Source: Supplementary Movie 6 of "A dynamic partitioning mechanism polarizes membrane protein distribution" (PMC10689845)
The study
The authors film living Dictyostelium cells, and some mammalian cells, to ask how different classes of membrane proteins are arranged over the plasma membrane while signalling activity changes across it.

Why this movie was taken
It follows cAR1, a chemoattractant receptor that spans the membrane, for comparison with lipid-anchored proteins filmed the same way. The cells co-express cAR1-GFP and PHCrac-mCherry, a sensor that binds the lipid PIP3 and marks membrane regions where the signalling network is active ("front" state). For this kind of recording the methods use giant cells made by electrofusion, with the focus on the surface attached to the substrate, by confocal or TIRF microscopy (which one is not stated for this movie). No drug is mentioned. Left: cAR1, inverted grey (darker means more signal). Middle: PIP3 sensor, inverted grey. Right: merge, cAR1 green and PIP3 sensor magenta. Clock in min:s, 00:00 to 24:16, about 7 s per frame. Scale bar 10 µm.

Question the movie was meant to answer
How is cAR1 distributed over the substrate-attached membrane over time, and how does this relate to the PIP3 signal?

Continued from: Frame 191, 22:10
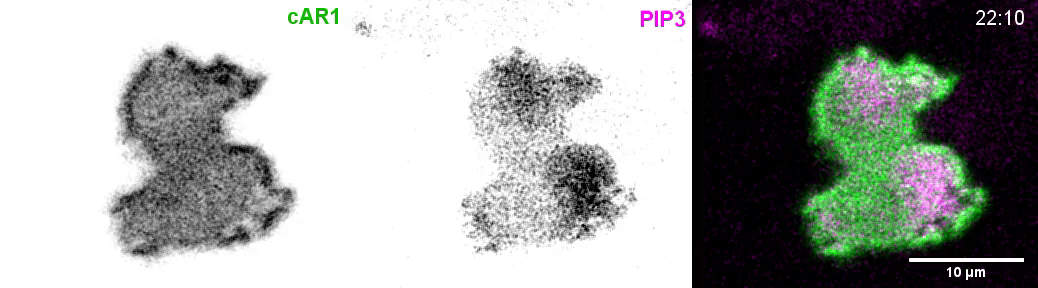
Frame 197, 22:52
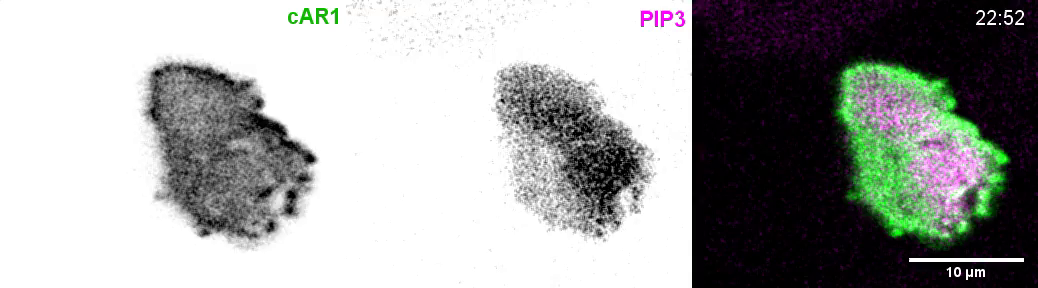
The two fronts have drawn the pinched cell back together, joining into one band along its right side, so the pinching at 22:10 was temporary. The lower-left PIP3 remnant died by about 22:24, while PHCrac strengthened in the upper lobe and the small upper-right projection was absorbed. The upper and right lobes then spread toward each other. Their notch narrowed to a cleft by 22:31 and filled by 22:45, and PHCrac linked them by 22:52. The PIP3-poor lower-left corner meanwhile withdrew several micrometres, leaving short spikes, probably retraction fibres. Actin protrusion at the fronts and myosin contraction behind would explain this; neither is imaged.

cAR1 is modestly paler in the upper front from 22:24 to 22:45, but the stronger right front shows little contrast with the back-state membrane, so PIP3 alone predicts receptor density poorly. The receptor-dense seam at the closing notch probably reflects compressed or overlapping membrane. Gaps near the lower-right margin still lack both markers, consistent with lifted membrane.

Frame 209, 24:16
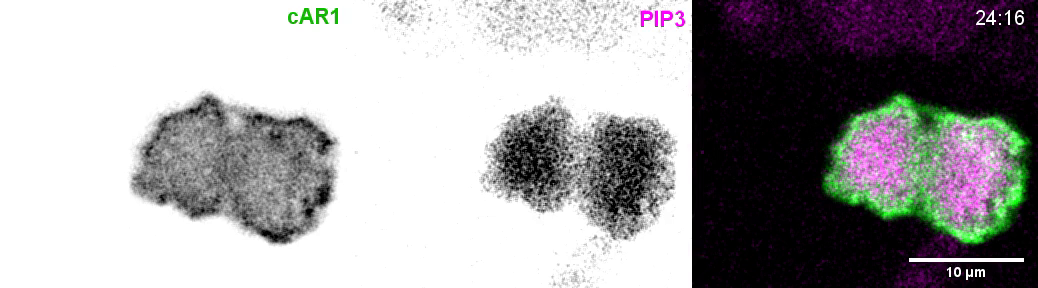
The joined band has broken down, and the cell has rebuilt two opposed fronts that stretch it sideways. PIP3 cleared from the upper lobe by 23:06, then weakened on the right, probably through delayed inhibition and PTEN return. The retreating right front put out a tongue of PHCrac toward the left margin at 23:13, whose tip separated between 23:20 and 23:27 as a patch of its own. The left front was therefore probably seeded by existing activity rather than by a fresh event. It grew steadily to about 6 µm while the right front recovered from about 23:41, and by 24:16 each filled a lobe. The footprint widened from about 13 to 18 µm as the PIP3-poor waist pinched in and the ragged upper projection withdrew, fitting actin protrusion at both fronts and contraction between them.

cAR1 stays continuous through both fronts and the waist, but is about a fifth paler in the core of the left front from 23:48, with softer contrast by 24:16. A spot intensely bright for both markers in the right front at 23:41 is largely gone by 23:48, probably a fold or endocytic cup. Across the movie, the receptor is never cleared from fronts: near-uniform distribution fits best, with a weak back-state bias not excluded. Its dense, PHCrac-poor rim remains ambiguous. PHCrac signal from adjoining cells has strengthened above and appeared below, suggesting renewed approach to the substrate.

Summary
The cell's Ras/PI3K network behaves as an excitable system. Membrane patches spontaneously enter a PIP3-rich front state, the state spreads, and delayed inhibition with returning PTEN probably ends it; PHCrac reports only the PIP3. Two domains at 00:00 joined and swept into the low-PIP3 lobe by 01:31. A front recruited nearly the whole footprint by 06:46, then broke into an arch (07:28) and three lobes (08:10), which merged by about 08:52. Activity fell to one upper lobe at 11:05 and small remnants at 12:50, then reignited and spread through the cell by 15:17. Later fronts formed a C around a cleared centre (18:19), split repeatedly, and ended as two opposed domains (24:16). Cell shape followed these states: membrane spread beside fronts, while PIP3-poor margins retracted, notched or pinched. Actin protrusion and myosin contraction probably explain this; neither was imaged. Throughout, cAR1 stayed in the membrane as PIP3 came and went.

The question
CAR1 covers the adherent membrane near-uniformly, apart from a dense rim and transient clumps, and does not redistribute strongly with PIP3. At matched distance from the margin, fronts average about 7% less cAR1 signal than back-state membrane. In the study's companion recordings, displayed signal in the most PIP3-rich quarter of the membrane falls to about 20% (Gβγ) and 55% (PKBR1) of that in the PIP3-poorest quarter, against 90% for cAR1. The clearest evidence here is at 05:08–05:43, where the front carries slightly more receptor than the back; at 06:46, where cAR1 persists under nearly complete PIP3; and at 18:19, where it changes by under 10% across a sharp boundary. The movie answers clearly that fronts do not exclude cAR1. It does not show a perfectly even distribution: cores of some compact fronts are 20–30% paler (03:16, 11:54, 16:48–17:02, 20:53, 23:48). The deficit softens as the cell spreads and is absent or reversed elsewhere, so contraction, folding or membrane height could cause it; a weak back-state bias remains possible.

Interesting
First, small front remnants or offshoots repeatedly reseeded larger fronts (12:50–15:17, 17:58–18:19, 23:13–23:48), and membrane cleared about 20 s earlier refired near 09:41. Refractoriness may therefore be short or spatially uneven. The reseeding is clear; its cause is not. Imaging active Ras and PTEN with PIP3, then recruiting PI3K locally at set delays after clearing, would test this.

Second, opposed fronts stretched the cell and pinched its waist (22:10, 24:16), but the first pinch, to about 7 µm, reversed when the fronts joined. In earlier work, multiple leading edges can tear a cell into fragments (PMC2645504), so opposed fronts might drive fission in large cells. The shape link is fairly strong, causation unproven. Actin and myosin II imaging, with PI3K inhibition or myosin II-null cells, would test it.

Third, the rim stays rich in cAR1 but poor in PHCrac, even at 06:46. Folded membrane is likely, since dense projections dispersed on spreading, but folding alone should not lower PHCrac. The thin margin may hold less cytosolic sensor, or PIP3 may really stop short of the edge, as in macropinocytic cups, where it reaches almost to the lip (PMC7614961). Gβγ also outlines PIP3-rich lobes in its companion recording, so the rim is not special to cAR1. Comparing cAR1 with a neutral membrane dye, in z-stacks, would separate these.

